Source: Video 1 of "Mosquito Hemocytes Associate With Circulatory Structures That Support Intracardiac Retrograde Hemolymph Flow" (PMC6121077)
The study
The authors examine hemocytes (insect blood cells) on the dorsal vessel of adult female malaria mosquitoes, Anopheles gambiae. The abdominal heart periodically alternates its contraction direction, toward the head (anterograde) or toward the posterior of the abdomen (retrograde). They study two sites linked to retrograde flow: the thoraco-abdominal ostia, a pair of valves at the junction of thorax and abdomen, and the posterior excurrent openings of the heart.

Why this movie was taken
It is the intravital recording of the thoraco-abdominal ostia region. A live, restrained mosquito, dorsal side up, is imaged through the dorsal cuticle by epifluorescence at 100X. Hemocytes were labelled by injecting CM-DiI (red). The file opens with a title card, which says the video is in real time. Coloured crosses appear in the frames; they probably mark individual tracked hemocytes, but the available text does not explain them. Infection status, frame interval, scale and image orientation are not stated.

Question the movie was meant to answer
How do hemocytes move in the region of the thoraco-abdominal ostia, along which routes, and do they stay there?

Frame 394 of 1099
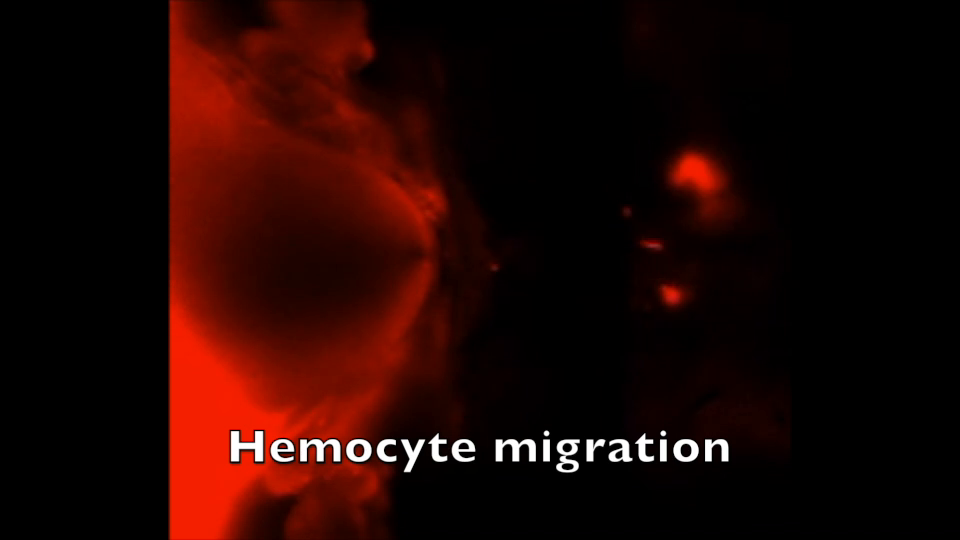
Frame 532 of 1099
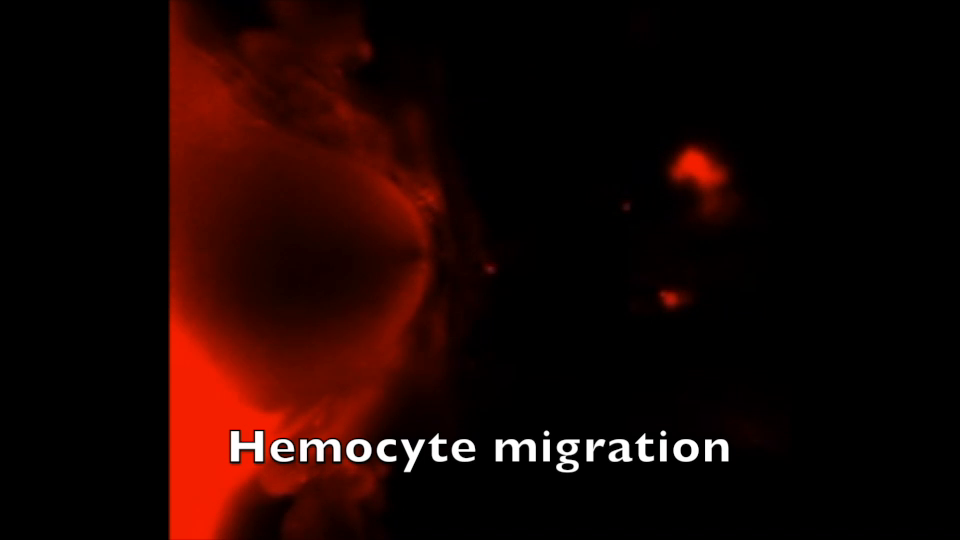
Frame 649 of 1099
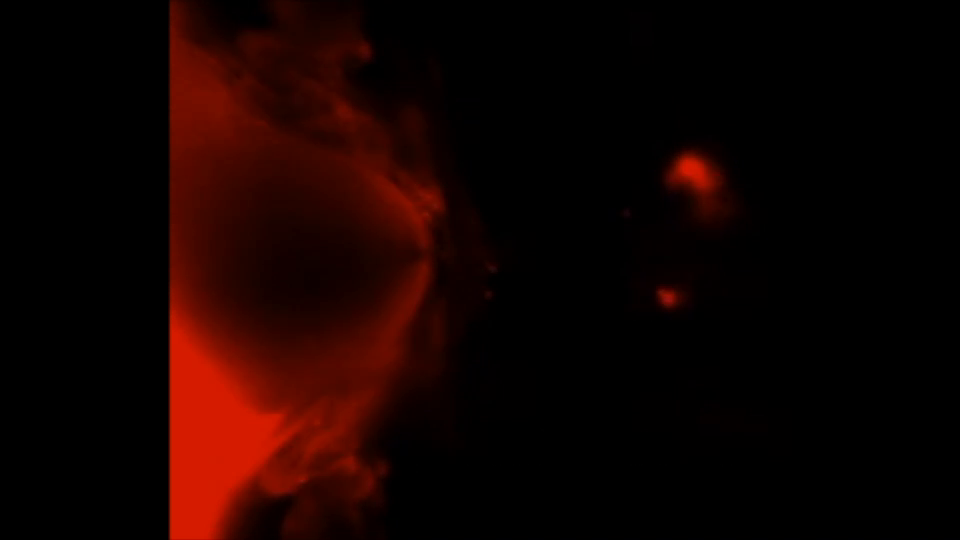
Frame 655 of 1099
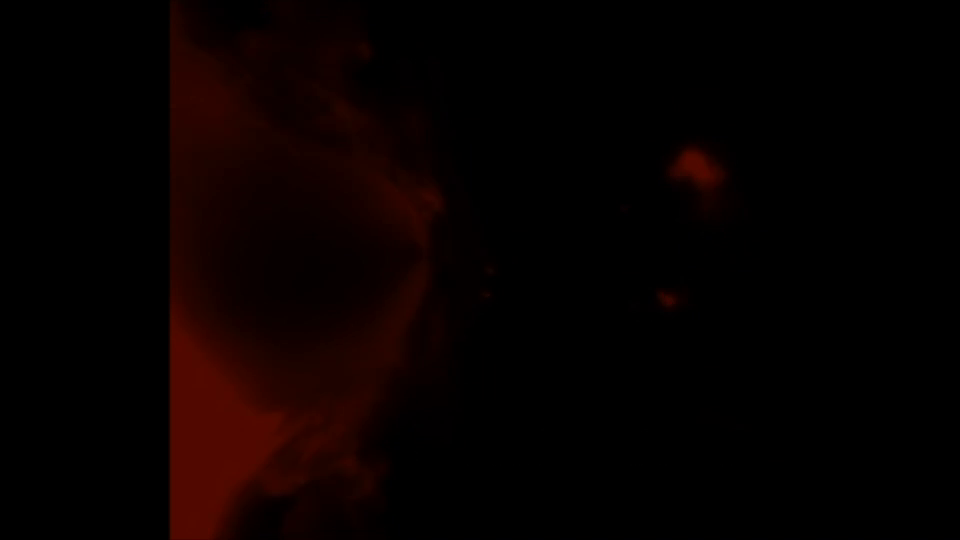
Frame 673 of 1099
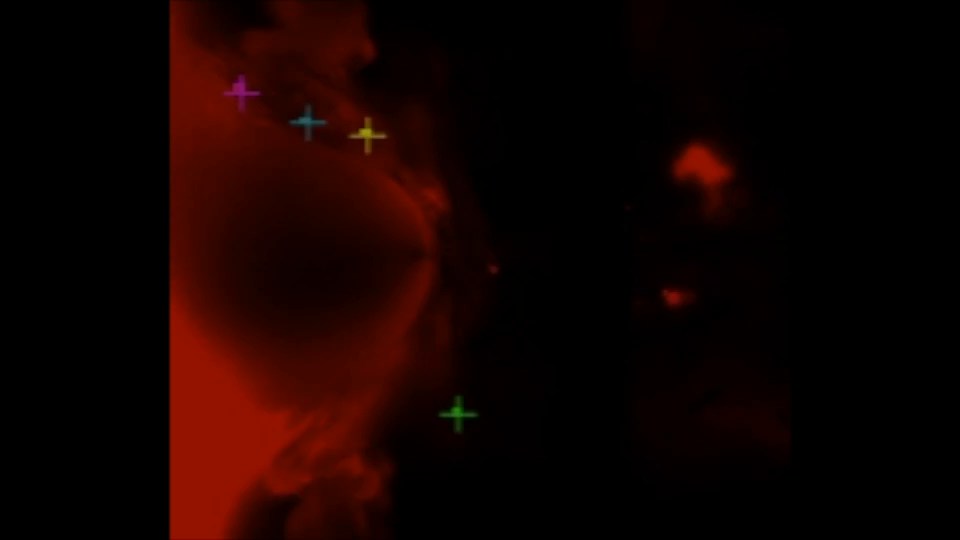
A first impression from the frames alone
The cell advances when abdominal tissue is pulled inward and slips back between pulls, which is not the phase simple diastolic suction predicts. Seen: each inward jump toward the thoraco-abdominal ostia coincides with the pull of both patches toward the midline, and part of each gain is lost before the next pull. Knowledge: a heart should take in hemolymph while it relaxes. If the pull is local systole, the timing is reversed. Inference: the anterior heart may already be filling while the contraction wave passes the patches' segment, or abdominal contraction may push hemolymph forward, or the pull may be an alary-muscle or filling movement. Tissue rocking could also add an in-phase component. The phase could show what actually moves cells into this inlet.

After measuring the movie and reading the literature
Blood cell likely drawn in during heart refilling
One mosquito blood cell nearing the heart's front inlet jumped forward on all 14 heartbeats measured and slipped back partway each time, and each jump came as a dim glow along the heart returned, which fits ordinary refilling better than a reversed rhythm, although the heart wall itself could not be measured.

The decisive test, heart-wall diameter at the inlet with tracer beads, cannot be run on this movie. What follows rests on one cell, one mosquito and a dim glow used as a proxy for filling.

The first reader's description is correct. The cell moved toward the front inlet at 14 of 14 pulls, by a median of 20 pixels, and slipped back after all 14, losing about 56 percent of its summed advance. A stationary cell beside the inlet moves only 1 to 4 pixels per beat, and the jump survives its subtraction. The authors' tracking cross, on a re-encoded copy of the same recording, zigzags likewise. Of two cells in the opposite channel, one leapt at a pull and one advanced fairly continuously, so the step-and-slip pattern is not general.

The interpretation, that this phase contradicts diastolic suction, needs the pull to be systole. That is not supported. Glow behind the inlet falls before the pull and is higher after it in 14 of 14 cell pulls and 8 of 8 earlier pulls, in both encodings. The band beside the inlet is wider when bright in 13 of 13 early beats and 7 of 9 late beats. It dims while the neighbouring stationary cell is nearly still, and two cells in the band vanish as it dims. I infer that dimming is emptying and brightening is refilling, which puts the jump at early refilling.

Three measurements speak against a clean suction account. The cell reaches half its advance before the inlet glow reaches half its recovery in 13 of 14 beats; the lead is mostly below sampling early, but about 2 to 4 frames late, where the glow is near the compression floor. In the abdomen the dimming spreads beyond the midline, so it is not purely a heart signal. The patches move outward while the glow is dim, as a swelling heart might cause. I therefore give refilling about 60 percent. Suction as the cause is untested, and ventral abdominal contraction is not excluded.

The other movie does not show the inlet. All five source figures are stills, diagrams or counts without motion data, and the text passages read give route and speed, not phase. Oscillating, net-forward particles near Anopheles ostia are already published, and diastolic inflow through ostia is an established proposal. What is left is a single-cell instance at a specific inlet: ordinary, and of low interest.

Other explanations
(1) Pull = systole; dark = heart swollen with unlabelled hemolymph pushing tissue outward (about 15%). For: patches move outward while dark and snap inward after; the cell tends to lead the glow. Against: the band narrows when dark in 13/13 early beats; two cells disappear at the dimming.
(2) Glow change is scattered light or tissue displacement, not filling, so phase stays unknown (about 12%). For: off-midline dimming. Against: flank and thorax are flat in the well-exposed part, and ostial dimming comes while the nearby stationary cell is almost still.
(3) Delayed contraction wave between ostia and patches, so both phases coexist (about 5%). Patch, ostia cell and glow differ by only about 1-2 frames in most measures; a fast wave is unresolved.
(4) Ventral abdominal contraction (about 6%): known bursts at 1.98 Hz averaging 5.37 contractions, beginning only in anterograde periods. The ventral wall is not visible, so not excluded; a cell in the band moving rearward (347-349) is one event against.
(5) Tissue rocking or tracking error (about 2%): 1-4 px against 4-38 px.

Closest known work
Nearest opened: PMC2944847: microspheres in the Anopheles abdominal hemocoel oscillate with net drift toward the ostia. Same kind of motion; left as new is only the stepping of one hemocyte at the thoraco-abdominal inlet, timed against tissue pull and glow.
PMC6121077 (opened): same movie and inlet, no phase in the passages read.
PMC10822924 (opened): proposals that alary muscles control inflow through ostia during diastole; in Calliphora, systole stretches elastic fibres. Same principle, not this inlet.
PMC13542457 (opened): Anopheles contraction directionality; no inlet phase in the passages read.
Wasserthal 2007 and Glenn 2010 were seen as citations only, not opened; either may already report inflow phase.

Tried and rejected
Free-running tracking lost the cell after about frame 545; replaced by cross-guided tracking. Whole-patch centroids mixed shape with motion; registration was used. Wave direction is unsettled: the ostia cell leads the patch by 0.4-0.8 frame, but abdominal glow recovers slightly before ostial glow. Whether the weak interval 490-545 is a heartbeat reversal is undetermined. Spot detection in the heart was dominated by the patch edge. Video 2 gave no test. The claim that the glow is specific to the heart lumen was dropped for the abdomen after a check.

